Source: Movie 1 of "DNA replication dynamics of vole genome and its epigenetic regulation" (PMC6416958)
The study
The authors use cultured fibroblasts from the female vole Microtus cabrerae, whose giant X chromosomes carry large heterochromatin blocks, and ask how chromatin marks relate to DNA replication.

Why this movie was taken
It follows replication in a living cell through S-phase, with no drug treatment mentioned. Cells were transfected with three constructs: CFP-PCNA (red in merge, active replication sites), GFP-macroH2A1 (green, used to mark facultative heterochromatin) and DsRed-HP1 beta (blue, used to mark constitutive heterochromatin). A title card comes first; it labels macroH2A "Xi" and HP1 beta "Xa" and reads "from Se to Sl" (apparently early to late S-phase). Then four panels, left to right: PCNA, macroH2A and HP1 beta in inverted grey (dark means more signal), then the colour merge. Images are maximum projections of spinning disk confocal z-stacks, 20 min apart; no clock is visible in the frames seen. Scale bar 5 µm.

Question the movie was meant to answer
Where in the nucleus are the active replication sites as S-phase proceeds, and how do they relate, in place and time, to the macroH2A1-marked and HP1 beta-marked heterochromatin?

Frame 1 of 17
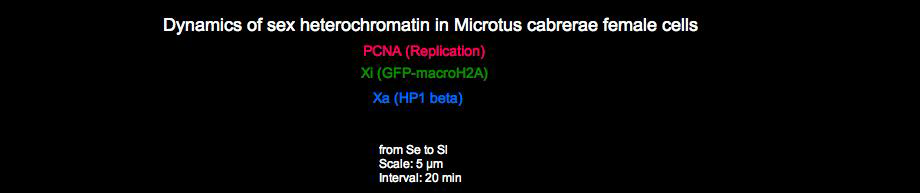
The system is the nucleus of a female Microtus cabrerae fibroblast copying its genome, including two giant X chromosomes that carry large blocks of heterochromatin. PCNA is the sliding clamp that encircles DNA and tethers polymerases at forks, so CFP-PCNA gathers into foci where synthesis is under way and spreads diffusely when it is not loaded. MacroH2A1 is a histone variant enriched on the inactive X, and here it marks facultative heterochromatin. HP1 beta binds H3K9-methylated histones and marks constitutive heterochromatin. The card names these two signals "Xi" and "Xa", but neither protein is strictly confined to one chromosome, so each is better read as a chromatin state.

In other mammalian cells, gene-rich euchromatin replicates early in many small foci, facultative heterochromatin around the nuclear and nucleolar edges follows, and constitutive blocks usually come late. The movie can test whether the vole's X heterochromatin keeps that order, by showing when PCNA enters each marked domain and when it leaves.

No cell is visible yet, so this frame gives no evidence of replication state. The card announces only a passage from early to late S-phase, sampled every 20 min, slow enough that individual foci may assemble and disperse between images.

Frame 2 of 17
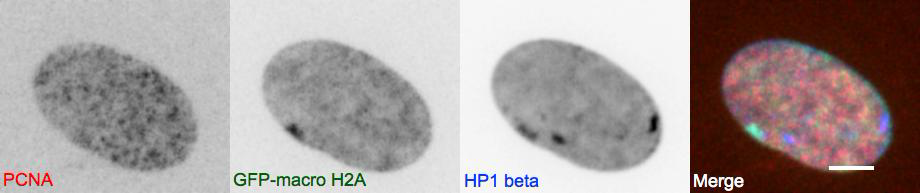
The nucleus is in S-phase and, to judge from its pattern, in early S: PCNA is loaded in many small foci throughout the interior, as in other mammalian cells when dispersed euchromatin is being copied from many origins at once. The silent chromatin looks largely uncopied. MacroH2A1 is concentrated in one compact body against the nuclear envelope, probably part of the inactive X, and PCNA forms no matching cluster there. The thin nuclear rim is also poor in PCNA relative to the two chromatin markers.

HP1 beta marks two strong blocks, one near the macroH2A1 body and one at the far end of the nucleus, plus a weaker patch overlapping the macroH2A1 body itself. That body therefore seems to carry both marks, although a projection can superimpose separate domains. This supports reading the labels as chromatin states; which HP1 beta block belongs to the active X cannot be told here.

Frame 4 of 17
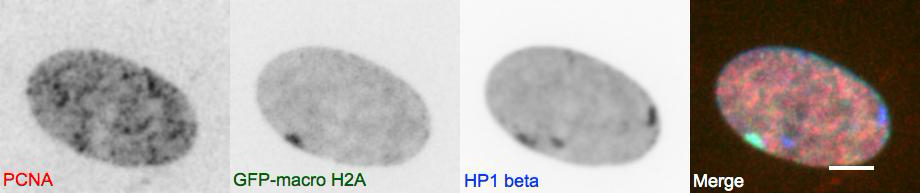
The nucleus is still in early S, copying dispersed chromatin. PCNA foci remain scattered through the interior and sparse at the nuclear edge over about 40 minutes, as expected while euchromatic forks finish and release their clamps and neighbouring origins take over. The coarser clusters in this frame do not show a shift towards mid S, because its PCNA image is softer, enough to merge fine foci into larger ones. The paler interior areas may be nucleoli or chromatin not currently replicating.

The marked heterochromatin appears unengaged. The macroH2A1 body and the two strong HP1 beta blocks keep their places and compact form, and all three stay poorer in PCNA than the surrounding nucleoplasm. One PCNA cluster now lies between the macroH2A1 body and the nearby HP1 beta block, so synthesis may be occurring in adjacent chromatin, though the projection cannot show contact.

The nuclear outline dents and recovers next to these domains without any change in replication. The paler nucleoplasmic macroH2A1 should not be read as loss of the histone: its signal fluctuates between time points, possibly from focus or display scaling.

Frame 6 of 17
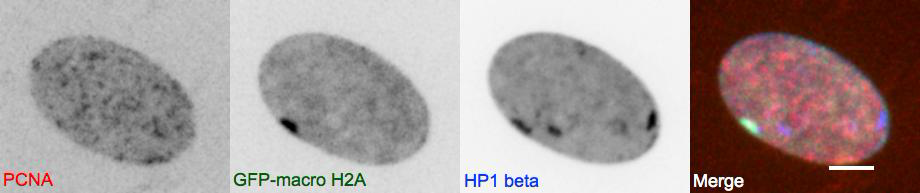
The nucleus is still copying mostly dispersed chromatin, with many small PCNA foci throughout the interior. Fine foci persisting while their arrangement changes fit early S, in which forks finish and unload PCNA while other origins fire, but 20-minute sampling cannot follow single foci.

PCNA is becoming somewhat richer at the nuclear edge, from roughly 0.6 to 0.7 of the interior level, with a few larger clusters there, perhaps the first peripheral domains to engage. Another cluster sits near a faint HP1 beta patch inward of the far-end block, a possible overlap that needs to persist before it means anything.

The macroH2A1 body and the strong HP1 beta blocks stay compact, without PCNA filling them, so bulk synthesis there has probably not begun. The stronger macroH2A1 signal rises with its nucleoplasmic background, so it does not show new histone deposition.

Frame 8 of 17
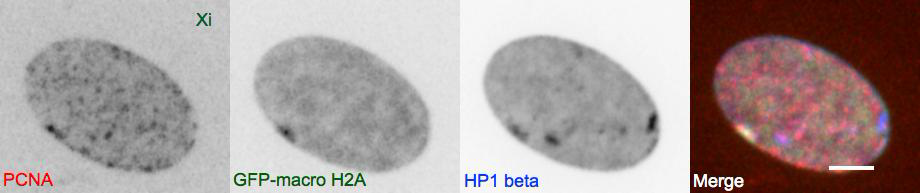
The nucleus has begun copying the macroH2A1-marked body, the presumed inactive X region that the authors now tag "Xi". The body held no distinct PCNA cluster 20 minutes earlier; it is now about twice as rich in PCNA as the nucleoplasm, concentrated toward one end. Probably many neighbouring origins fired together, although a projection cannot prove overlap in depth.

MacroH2A1 in the body stands out less, falling from about 2.6 to 1.9 times the nucleoplasm over 40 minutes, mostly as PCNA arrives. Local chromatin opening is possible, but an equally large dip occurred earlier without PCNA, so focus could explain it and histone loss is not shown. HP1 beta in the body changes little.

Elsewhere, the interior has fewer strong PCNA foci and the nuclear edge proportionally more, fitting a move toward mid S. The PCNA cluster at the faint HP1 beta patch persisted for at least 20 minutes, taking the patch's two-part shape, and has now largely dispersed, strengthening the case that this patch was replicating. A focus may touch the inner HP1 beta block, while the far-end block remains unfilled: the marked domains do not start together.

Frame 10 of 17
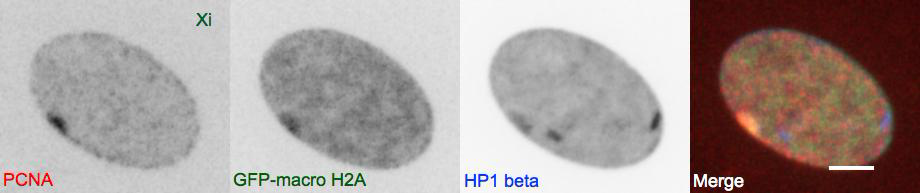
The nucleus has greatly reduced synthesis in its dispersed chromatin and now concentrates replication in the macroH2A1-marked Xi body. Interior PCNA foci fade within about 20 minutes, while those at the nuclear edge hold up better, so the rim now carries nearly as much PCNA as the interior. This is expected if euchromatin finishes ahead of peripheral silent chromatin. The remaining fine PCNA texture is probably mostly unloaded clamp plus some continuing forks.

In the Xi body, PCNA grows from a small cluster at one end to cover about nine-tenths of the marked region, and stays for at least 40 minutes. Individual forks probably finish sooner, so this suggests origins firing in succession across a large domain. MacroH2A1 remains there during synthesis, looking broader and less sharply defined; decompaction is possible, but its rising nucleoplasmic signal lowers the contrast.

Both strong HP1 beta blocks remain compact without PCNA. The focus that seemed to touch the inner block is gone, so it was probably neighbouring chromatin. These blocks are thus likely to replicate later.

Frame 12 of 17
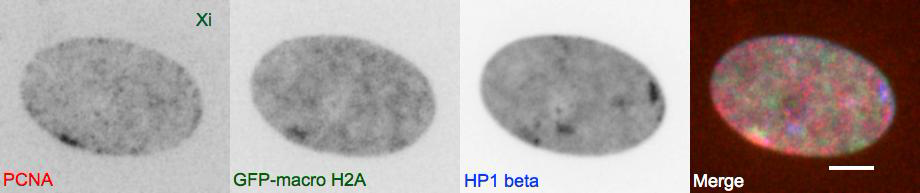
Replication in the Xi body is past its broadest phase but not finished. PCNA first stretches along the nuclear envelope, then shrinks to a smaller cluster on the body's envelope side, and its share of the macroH2A1-marked area falls from about nine-tenths to one-third in 40 minutes. Forks in the inner part have probably finished and released their clamps. Synthesis continues just outside it, where an HP1 beta spot also lies; this could be the outer part of Xi or adjoining chromatin at the envelope. The marked bodies turn with the whole nucleus, so rotation may account for some of this shape change.

The interior stays quiet: only weak, fine PCNA texture remains there, with no return to the early pattern, while discrete foci persist along the rim. This looks like mid S, with dispersed replication low and Xi overlapping peripheral replication.

Small PCNA foci appear beside the inner HP1 beta block, perhaps touching it, and then largely disperse without filling it, and rim foci near the far-end block do not fill that either. Neither strong block shows bulk synthesis yet.

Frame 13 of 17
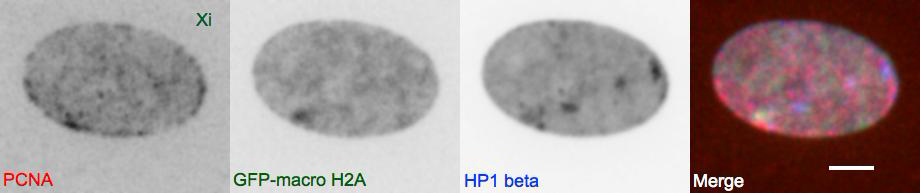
The nucleus remains in mid S, with replication now gathering at the far-end envelope while some persists beside the Xi body. PCNA strengthens along the rim next to the far-end HP1 beta block, from about 1.2 to 1.4 times the nucleoplasmic level, whereas the rest of the rim keeps the foci it already had. In other mammalian cells, silent chromatin at the lamina is also copied in the second half of S.

In the Xi body, PCNA stays in a small cluster on the envelope side, with macroH2A1 just inward of it and mostly free of PCNA. These forks are probably copying the outermost Xi chromatin or its neighbours at the envelope. MacroH2A1 stands out only slightly more clearly, too little to show recompaction after copying.

The inner HP1 beta block is unchanged and unfilled. The far-end block also remains unfilled, with PCNA no higher inside it than in the nucleoplasm, but the growing PCNA on the rim now lies right beside one end. This could be the first approach of replication to that block; the softer image prevents a finer reading of its texture.

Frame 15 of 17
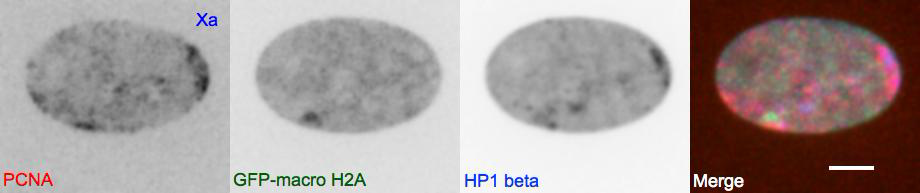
The nucleus has begun replicating the far-end HP1 beta region, which the authors now tag "Xa". PCNA closes around the block from its two ends and adjoining rim within about 20 minutes, while the densest HP1 beta core stays paler. It then coarsens into large clusters that overlap much of the domain, still strongest beside the core. Mouse chromocenters show the same order, with replisomes assembling around compact heterochromatin before appearing inside it (PMC6949026). Origins probably fire successively along the domain, although projection cannot separate adjoining chromatin. HP1 beta remains bound as the block lengthens along the envelope, so copying does not require wholesale loss of this mark; the stretching may reflect local decompaction.

Beside the Xi body, PCNA briefly broadens, then flattens against the envelope with compact macroH2A1 just inward and mostly clear of it. If this strip belongs to Xi, its copying started first but overlaps Xa in time; it could instead be neighbouring chromatin at the envelope.

Interior replication is coarser, consistent with mid to late S. Clusters gather near the inner HP1 beta block without clearly filling it, and others lie near the faint HP1 beta patch, which is fading.

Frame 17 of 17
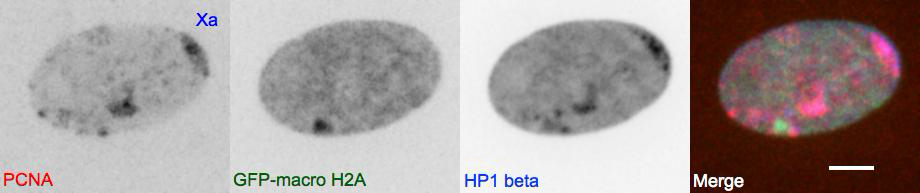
The nucleus has reached late S, with synthesis concentrated in constitutive heterochromatin. In the Xa block, PCNA first forms a nearly continuous band that now includes the HP1 beta core, confirming bulk replication. It then thins along the adjoining strand that engaged earlier but remains dense over the core, so forks in the strand have probably finished while the core is still being copied.

The inner HP1 beta block engages last. PCNA clusters first gather around it and partly overlap it at about 1.8 times the nucleoplasmic level. Within 20 minutes one dense mass fills the block at about 3.5 times and even copies its side projection, a match that chance overlap would hardly produce. Many origins probably fired together. The block lengthens as it engages, which may reflect local opening. HP1 beta stays concentrated in both blocks during copying; its sharper signal need not mean extra binding.

Fine interior foci are largely gone. At the Xi body, PCNA shrinks from clusters around its edge to a small spot beside compact, mostly PCNA-free macroH2A1, so that domain is nearly copied. The observed order is therefore Xi body, Xa block, inner block, with overlap. The movie ends before S-phase does, and which chromosome carries the inner block remains unresolved.

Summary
Origins fire in successive groups, so PCNA marks where this vole nucleus is copying DNA. Counting the first cell image (frame 2) as 0 h, synthesis begins in many small interior foci, as expected for euchromatin in early S, while the marked heterochromatin stays free of PCNA clusters. By 2 h (frame 8), PCNA enters the macroH2A1-marked body, the presumed inactive X domain. Over the next 20–40 minutes interior foci fade, and the nuclear rim, poor in PCNA at first, comes nearly level with the interior. PCNA covers about nine-tenths of the Xi body by 2 h 40 min (frame 10), then shrinks toward its envelope side. From 3 h 40 min (frame 13), PCNA builds along the far-end rim, and by 4 h to 4 h 20 min (frames 14–15) it surrounds and overlaps the far-end HP1 beta block tagged "Xa", entering its core by 4 h 40 min (frame 16). At 5 h (frame 17), PCNA fills the inner HP1 beta block and remains dense over the Xa core, and the Xi body is mostly PCNA-free. Both chromatin marks remain during copying. The movie ends before S-phase does.

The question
Active sites move from dispersed chromatin (frames 2–7) to the macroH2A1 body (main phase frames 8–11, with residual synthesis at its envelope side to frame 16), then the far-end HP1 beta block (frames 14–17) and finally the inner block (frames 16–17). MacroH2A1-marked facultative heterochromatin therefore starts about two hours before the strong HP1 beta blocks, but the stages overlap. The main Xi phase lasts roughly 60–80 minutes, close to the average of about 80 minutes in control mouse myoblasts (PMC11514477). The movie answers the order and approximate timing clearly for this one nucleus, and the wider question only partly. Maximum projections can superimpose separate domains, 20-minute sampling blurs start times, some images are softer than others, and completion is not seen. The macroH2A1 body also carries some HP1 beta, and the movie alone cannot verify chromosome identity. In M. cabrerae the X carries constitutive heterochromatin across its short arm, centromere and part of its long arm (PMC5793180), so the inner block, about 4 µm from the macroH2A1 body, might be the constitutive part of Xi itself.

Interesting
1. PCNA surrounds the far-end HP1 beta block before entering its core, and the block lengthens from about 2.0 to 2.5 µm around entry; the inner block also lengthens when it engages. Mouse chromocenters show outside-first assembly and local decompaction during copying (PMC6949026). Confidence is moderate, since rotation or focus could contribute to shape. Test: fast 3D volume measurements, with and without aphidicolin.

2. Two HP1 beta blocks engage at different times, and the inner one goes from partial overlap to full within about 20 minutes. Sequence, location or other chromatin marks may set timing beyond HP1 beta. Confidence is high for the order here, low for the cause. Test: many cells, with pulse-labelled DNA and FISH for X and autosomal repeats.

3. PCNA at the Xi body retreats toward the envelope while macroH2A1 lies just inward, looking diffuse mid-replication (frame 10) and compact later (frame 17). This suggests spatially ordered copying, perhaps with decompaction and recompaction. Confidence is low to moderate because macroH2A1 contrast also dips without PCNA (frame 3), and the late PCNA strip may be neighbouring envelope chromatin. Test: two-colour nucleotide pulses with super-resolution imaging, and macroH2A1 photobleaching to measure turnover.

